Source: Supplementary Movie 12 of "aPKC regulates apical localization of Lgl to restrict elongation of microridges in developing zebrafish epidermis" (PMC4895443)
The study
The authors study microridges, actin-based protrusions on the apical surface of peridermal cells, the outermost layer of the zebrafish epidermis. They ask whether cell polarity regulators, including the kinase aPKC, influence how these structures form.

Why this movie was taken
It is a close-up with higher temporal resolution than the study's other live films. The embryo is an apkc morphant (aPKCλ reduced with an antisense morpholino), anaesthetised and imaged live by confocal microscopy in the head epidermis at about 21 h post fertilization. Clones of peridermal cells express LifeAct-TagRFP, which labels F-actin, shown here in white on black. The single panel is a 100 x 75 pixel area cropped from Supplementary Movie 11 and enlarged 3.2 times. Acquisition was 2 frames per minute (30 s apart), played at 6 frames per second; 100 frames would cover about 50 min. No clock or scale bar is visible in the frames checked. Arrows added by the authors mark events of interest. Wild-type counterparts are Movies 9 and 10.

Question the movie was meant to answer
How do individual microridges behave from minute to minute when aPKC is reduced?

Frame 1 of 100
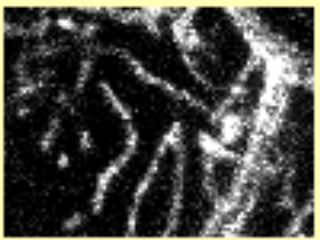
The outermost living layer of the zebrafish embryo, the periderm, builds microridges on its apical, outward-facing surface: low folds of membrane held up by a branched actin network. From other work, they begin as short actin pegs that join and lengthen into ridges, with the Arp2/3 complex nucleating new filaments, and mature ridges are thought to help retain mucus and resist abrasion. Actin turns over continuously inside them, so a ridge's length should reflect a balance of assembly, disassembly, fusion and breakage. aPKC, a kinase that helps define the apical domain, could influence that balance, and here its level has been lowered by morpholino. The movie asks which of these steps shifts from minute to minute.

At the outset, this cell already carries several long, mostly unbranched ridges, reported by LifeAct, alongside a few isolated short actin spots that may be pegs or ridge fragments. Some ridges end freely, while others come close to or meet neighbours, as at the peaked junction of two ridges near the centre; one image cannot say whether these are fusing or separating. The broad, actin-rich band on one side is probably the cell border, where junctional actin concentrates, with ridges running up to it. Whether these lengths are abnormal needs the wild-type movies.

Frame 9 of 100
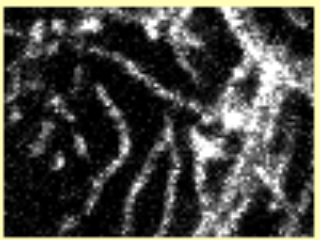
Over about four minutes the cell keeps its long ridges in place while their ends and junctions are remodelled, so persistence of a ridge and turnover at its tips seem to be separable here. The two ridges meeting at a peak stay joined, and a short stem has grown from that junction toward the neighbouring diagonal ridge, probably by new branched actin assembly. The curved ridge has nearly closed the gap to a separate fragment beyond its lower end; later frames must show whether they fuse. Among the isolated spots, one has stretched into a short rod, consistent with a peg elongating.

Actin near the border changes faster. The dense wedge withdraws the thin tip that reached the border and becomes a compact patch, while remaining attached to the ridge below it. A neighbouring clump becomes more continuous with border actin, and a new patch across the border appears, then lengthens. Whether reduced aPKC drives this is not resolved here.

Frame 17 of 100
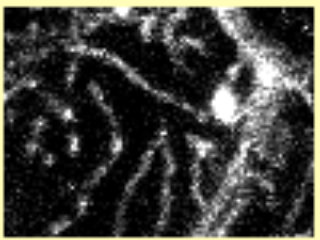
Actin near the border is being redistributed: the clump that had merged with border actin condenses into a dense, rounded patch within about two minutes, then lengthens and partly separates from the band, keeping a thin link to it. Over the same minutes the wedge below shrinks and dims, though its ridge remains. Local assembly or actomyosin contraction could compact the patch, but without a myosin marker this is a guess. The patch saturates the image, so its actin gain cannot be measured, and nothing shows that it takes filaments from the wedge.

The long ridges again persist while their ends change. The diagonal ridge becomes more continuous with a faint arc beyond its far end, and the short rod beneath now nearly touches it. The curved ridge and the fragment below it come within a faint bridge of each other, far weaker than either ridge, so end-to-end fusion is possible but not shown. The stem at the peaked junction has faded rather than reaching the diagonal ridge, so new growth can be abandoned.

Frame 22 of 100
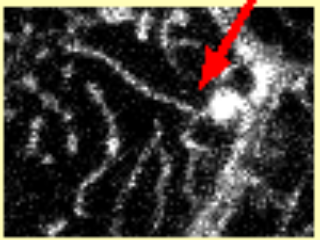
Microridge ends in this cell make contacts that are easily reversed. The faint bridge between the curved ridge and its lower fragment never fills with actin, and a clear dark gap separates them by the end, so the approach was not a fusion. The faint arc beyond the diagonal ridge's far end also breaks up. Among the isolated structures, a short rod that had beaded into two spots becomes continuous again and stays so, which could be actin refilling one rod or two spots coalescing.

Near the border, the dense actin patch rounds up and then broadens back toward the junctional band, reversing its partial separation. The authors' arrow, which they use for fusion events, points toward the diagonal ridge's near end beside this patch. That end touches the patch through a faint bridge, while the wedge below thins into a bent strand whose upper tip rises toward the same point. The ridge end is therefore being approached from two sides, probably by local actin assembly. Which contact will hold, and whether reduced aPKC matters, cannot yet be judged.

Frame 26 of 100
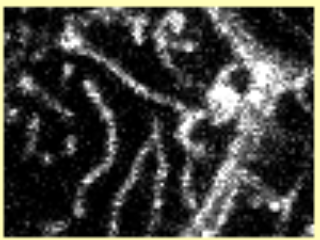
The diagonal ridge is gaining a new partner: its near end links to the bent strand left from the wedge, making an almost continuous, sharply bent ridge that runs down into the ridge below. The link appears within 30 s to 1 min, then the strand thickens as its LifeAct signal rises, so local actin assembly probably reinforces the connection. The authors' arrow, their mark for fusion, stays by this ridge end while the link forms. Meanwhile the bridge to the dense patch, still present at first, weakens to a narrow dark gap, so of the two contacts the strand is the one being consolidated. The patch itself loosens from a saturated ball into a less uniform mass and stays connected to the border by a thickening arc, consistent with actin disassembly or relaxation, or with the patch spreading.

The diagonal ridge's far end gathers a dense actin cluster over the same two minutes, so both its ends are active while its shaft persists. The curved ridge's lower fragment remains separate. Only later frames can show whether the new join lasts.

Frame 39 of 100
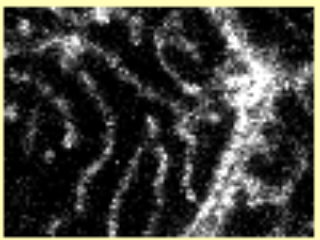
The dense border patch proves temporary: it opens into a ring within about two minutes, becomes a diffuse mesh over the next few, and is almost gone by the end. Probably its filaments disassemble or spread, although LifeAct cannot show whether any of them enter the brighter border band. While it loosens, the patch briefly bridges to the bent strand again, so a lost contact can return. The strand brightens and then thins, yet still links the diagonal ridge to the ridge below, so this join outlasts the patch.

Even an established junction can break. At the peak, the left-hand ridge loses contact first, at about 3.5 min; contacts on both sides then flicker from frame to frame, and by the end the tip is a short rod parted from both ridges. Local actin loss or tension could sever them. Thus isolated rods can come from ridge breakage as well as peg growth. A faint bridge again forms between the curved ridge and its lower fragment, strongest around 3 min, and fails, while the hooked ridge above extends toward the border. Ridge fusion and fission therefore coexist here.

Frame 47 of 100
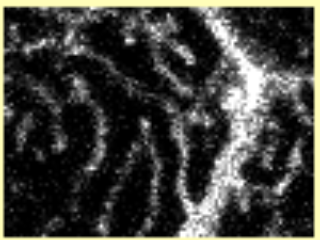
The isolated rod at the broken peak is recaptured, but its contacts flicker between partners. It rejoins the right-hand ridge within about 30 s, touches the left-hand ridge instead at about 1 min, returns to the right, is nearly free again around 2.5 min, and then settles as the right-hand ridge's tip. The left-hand ridge comes close without a clear lasting join, and its LifeAct signal weakens. Breakage therefore need not doom a fragment.

Beside the curved ridge, a short arc of ridge links to the isolated spot below it and then to the remaining spot and rod, making a beaded U-shaped ridge by about 1.5 min, consistent with pegs and fragments coalescing. The curved ridge's upper end thickens and bridges to this arc, while its lower half loses actin, so whole segments turn over, not only tips.

The ridge formed from the diagonal and the bent strand smooths from a kinked line into a gentle arc, and its lower end reaches the border band by the last minute. Probably local actin remodelling or cortical tension straightens it. Across the border, the neighbouring cell's dense loop thins, then a compact rod brightens on its far side.

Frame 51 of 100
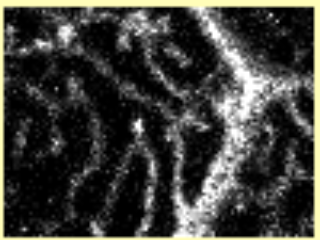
The broken peak is now repaired on both sides. The left-hand ridge reaches the right-hand ridge just below its tip within about 1 min, loses the contact briefly, and is rejoined by the end. The recaptured rod becomes a short stem above the fork, its LifeAct signal brightest at the end. Both original partners are thus recovered, the second simply later. Branched assembly at the facing ends probably closed the gap, though lateral drift of the ridges could contribute.

The curved ridge also reverses: actin refills its lower half, while its upper half now dims. Its regrown lower end again stops short of the fragment below, so refilling restores the ridge's old length without fusing the two. Actin gain and loss seem to alternate between segments along a persistent path. The spots left beside the arced ridge link to its upper end as a short side branch, and its lower end stays joined to the border.

Across the border, the neighbour's compact rod fades into diffuse signal while a ridge nearer the cell junction becomes more continuous.

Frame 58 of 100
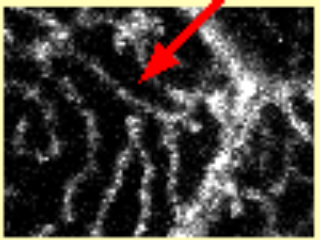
The fork's stem reaches the diagonal ridge, a contact it had failed to make early in the movie. The dark gap between them begins to fill about 1 min in and closes by about 2.5 min; the link then stays roughly half as bright as the diagonal ridge itself. The authors' arrow, their mark for fusion, appears just as the gap closes. The stem's tip is dense with LifeAct, so actin assembly there probably drives the approach, though the ridges may also drift together. Both arms of the fork hold, and the left-hand ridge gains signal.

The ridge above the diagonal ridge weakens over the same minutes. It first runs unbroken toward the border; within about 1.5 min the LifeAct signal along its middle falls by about half while its border-side end brightens and bridges to junctional actin. The arrow then covers the middle of the shaft, so a break there cannot be confirmed. Local disassembly probably thins the shaft.

The diagonal ridge keeps its connection to the arced ridge, though the side spot rounds up and looks nearly detached. Fusion and thinning therefore occur side by side on neighbouring ridges.

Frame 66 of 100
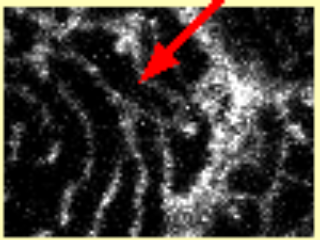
Microridges are exchanging partners. The diagonal ridge's contact with the fork's stem holds through these four minutes and smooths, until by the last minute the diagonal ridge runs almost continuously into the right-hand ridge. The authors keep their fusion arrow over this join. The diagonal ridge's link to the arced ridge meanwhile loses LifeAct signal and becomes faint and patchy. Probably actin assembly consolidates the new contact while the old link disassembles, though the ridges may also have drifted together.

The left-hand ridge separates from the fork after about 2 min and ends freely, so a fork that looked secure can still lose an arm. The U-shaped ridge beyond the curved ridge loses its base, leaving two short rods: another fission.

At the border, the bright end of the ridge above fades, and the patch beside it opens into a mesh while actin spreads diffusely into the neighbour's side. This favours disassembly or dispersal there. A faint strand of that ridge still emerges from beneath the arrow at times, so the ridge has thinned but cannot be called severed.

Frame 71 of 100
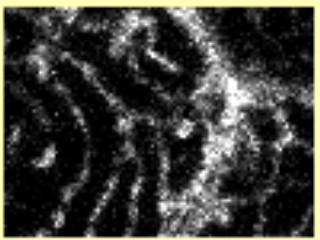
The thinned ridge above the diagonal ridge is still there. As soon as the authors' arrow clears, a faint LifeAct strand runs along its old path from the dense actin at its upper end toward the border patch, patchy but mostly above background, so its shaft had weakened rather than clearly been cut. Between this strand and the border, a short rod that lay there earlier as a dim streak brightens steadily over about two minutes and links to the dense actin at one end. Probably new actin assembly reinforces it.

Meanwhile that dense actin opens into an arch, much as the border patch opened into a ring earlier; it may release or reorganise filaments, but LifeAct cannot show that they feed the rod.

The diagonal ridge keeps its new partner, although the right-hand ridge dims just below their junction. A side link toward the arced ridge also reappears, so a ridge can hold two partners. The diagonal ridge's far end arches over to its own actin cluster, and the curved ridge's upper end draws close to that same cluster, while its lower tip is almost pinched off as a spot.

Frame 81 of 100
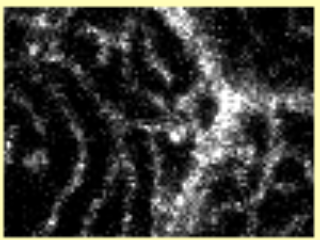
The curved ridge briefly fuses at its upper end with the actin cluster where the diagonal ridge begins. Their gap narrows and is nearly filled about 2 to 3 min in, while the authors' arrow, their mark for fusion, points to this spot. By about 3.5 min LifeAct has thinned there again and the cluster has condensed to a bright spot, so the join does not last. Its lower tip refills and stays continuous.

The arced ridge's side link gains a third partner: a thin strand extends from it to the compact actin spot near the border, nearly continuous about 2.5 min in and a clear arc soon after. Probably local assembly fills the gap, so a ridge network can grow by capturing spots. The left-hand ridge rejoins the fork within the first minute.

The thinned ridge above firms up at first, then fragments, leaving a piece near the border patch. The rod beside it lengthens before dimming, and its neighbouring arch resolves into thin, branched strands. The isolated spot beside the curved ridge loosens but remains. Across the border, the neighbour's loop becomes a longer, smoother ridge.

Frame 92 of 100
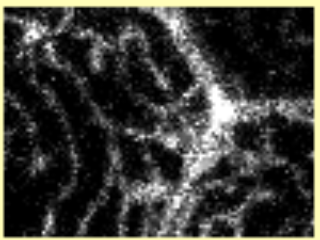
The fork is being rewired, with ridges again exchanging partners. The diagonal ridge now runs on into the left-hand ridge as one long line. The right-hand ridge brightens at its upper end about 2 to 3 min in, then joins actin near the border through a dense bridge that lasts to the end. This bridge forms at the arced ridge's foot while that ridge's shaft thins and fragments. Probably assembly at the foot builds the new link as the old shaft disassembles, but LifeAct cannot show whether its filaments are reused.

The captured spot blends into the side link, which thickens and reaches the border, so it outlasts the shaft it branched from. Nearby, the thinned ridge above becomes traceable again and links over the top to the separate rod as a hairpin, though its lower limb is patchy by the end. The isolated spot beside the curved ridge persists throughout. Across the border, the neighbour's long ridge breaks up as other segments form.

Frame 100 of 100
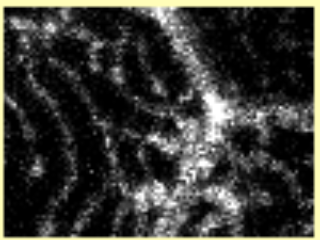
Actin at the cell border is spreading out while the long ridges just inside it hold. Within about 1.5 min, the junctional band below the three-cell meeting point loosens into a broad mesh, and the neighbour then builds a bright arch beside it. Probably filaments disassemble and reassemble locally, but LifeAct cannot show transfer between the two cells.

The hairpin's lower limb becomes nearly continuous with border actin at about 2 min, then fragments, leaving a compact spot by the last frame. Ridge breakage may therefore produce spots that resemble pegs. The side link stays dense near the border but thins where it meets the diagonal ridge. The fork still joins for most of the interval, although the left-hand ridge looks detached at the end, a gap no later frame can confirm.

Across the movie, ridge paths persist while contacts repeatedly form and fail. Whether reduced aPKC changes those rates needs the wild-type movies.

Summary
Periderm cells carry actin-supported microridges whose length reflects assembly, disassembly, fusion and breakage. In this aPKC morphant cell, long ridges are present from the start, and several keep recognisable paths for about 50 min while LifeAct signal along them and their contacts change within 30 s to a few minutes. A dense actin patch near the border rounds up by about 10.5 min, opens into a ring and mesh, and is almost gone by 19 min. Meanwhile the diagonal ridge gains a lasting link to the ridge below, the first fusion the authors mark. The peaked junction breaks before 19 min, its contacts flicker, and it is repaired by 25 min; its stem meets the diagonal ridge at about 27.5 min, the second marked fusion. The ridge above thins mid-shaft from about 26 min without a confirmed break. The third marked fusion, of the curved ridge's upper end with an actin cluster at about 37 min, lasts only a minute or so. By 45.5 min the diagonal ridge runs into the left-hand ridge, a join that looks interrupted in the last frame. Probably local actin assembly and disassembly drive these exchanges, with cortical tension contributing.

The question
The movie answers the question partly. With aPKC reduced, ridges persist as paths but repeatedly fuse end to end, link sideways, break and exchange partners. Joining can produce longer ridges: the diagonal ridge joins the bent strand (frames 22–26), then the fork's stem and right-hand ridge (54–66), then the left-hand ridge (81–92). Short rods and spots also coalesce, into a U-shaped ridge (39–48). Breakage is equally visible: the peak (33–39), the U-shaped ridge (58–66) and the arced ridge (81–92). Fusion and fission therefore coexist. The wild-type films of the same age and frame rate (Movies 9 and 10) look different: mostly actin spots and short rods. In the close-ups, the longest tenth of traced segments starts at a length two to two and a half times greater in the morphant. That agrees with other accounts that aPKC restricts ridge elongation by controlling Lgl and nonmuscle myosin II (PMC6704121). But only one embryo of each is filmed, magnification is not shown, and fusion and fission rates were not compared, so more frequent or longer-lasting fusion remains a likely, unproven route.

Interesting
1. Actin refills along old paths, as in the curved ridge (frames 47–51) and the thinned ridge above (66–77). In older, 48 h embryos, keratin keeps the ridge pattern after F-actin is disrupted (PMC7535935), so a keratin or membrane scaffold may do the same here. Recovery is clear; the scaffold at this early age is a guess. Co-imaging membrane, keratin and LifeAct would test it.

2. Dense patches open into rings, arches or meshes near the border (26–39) and in the cluster above the diagonal ridge (66–71). These could be actomyosin pulses or transient Arp2/3-driven assemblies. The pattern is fairly secure, the cause unknown. Myosin and Arp2/3 reporters, with acute inhibition of each, could separate them.

3. Contacts flicker before they settle: the rod at the broken peak swaps partners between consecutive frames (39–51). Myosin II minifilaments are reported to promote both fission and fusion of microridges (PMC10238495), and the aPKC–Lgl pathway acts on myosin, so reduced aPKC might change how often contacts are pulled together or apart. The flicker is measurable, although some switches are only one frame long; the mechanism is a guess. Imaging myosin with LifeAct at a few seconds per frame in wild type and morphant would test it.

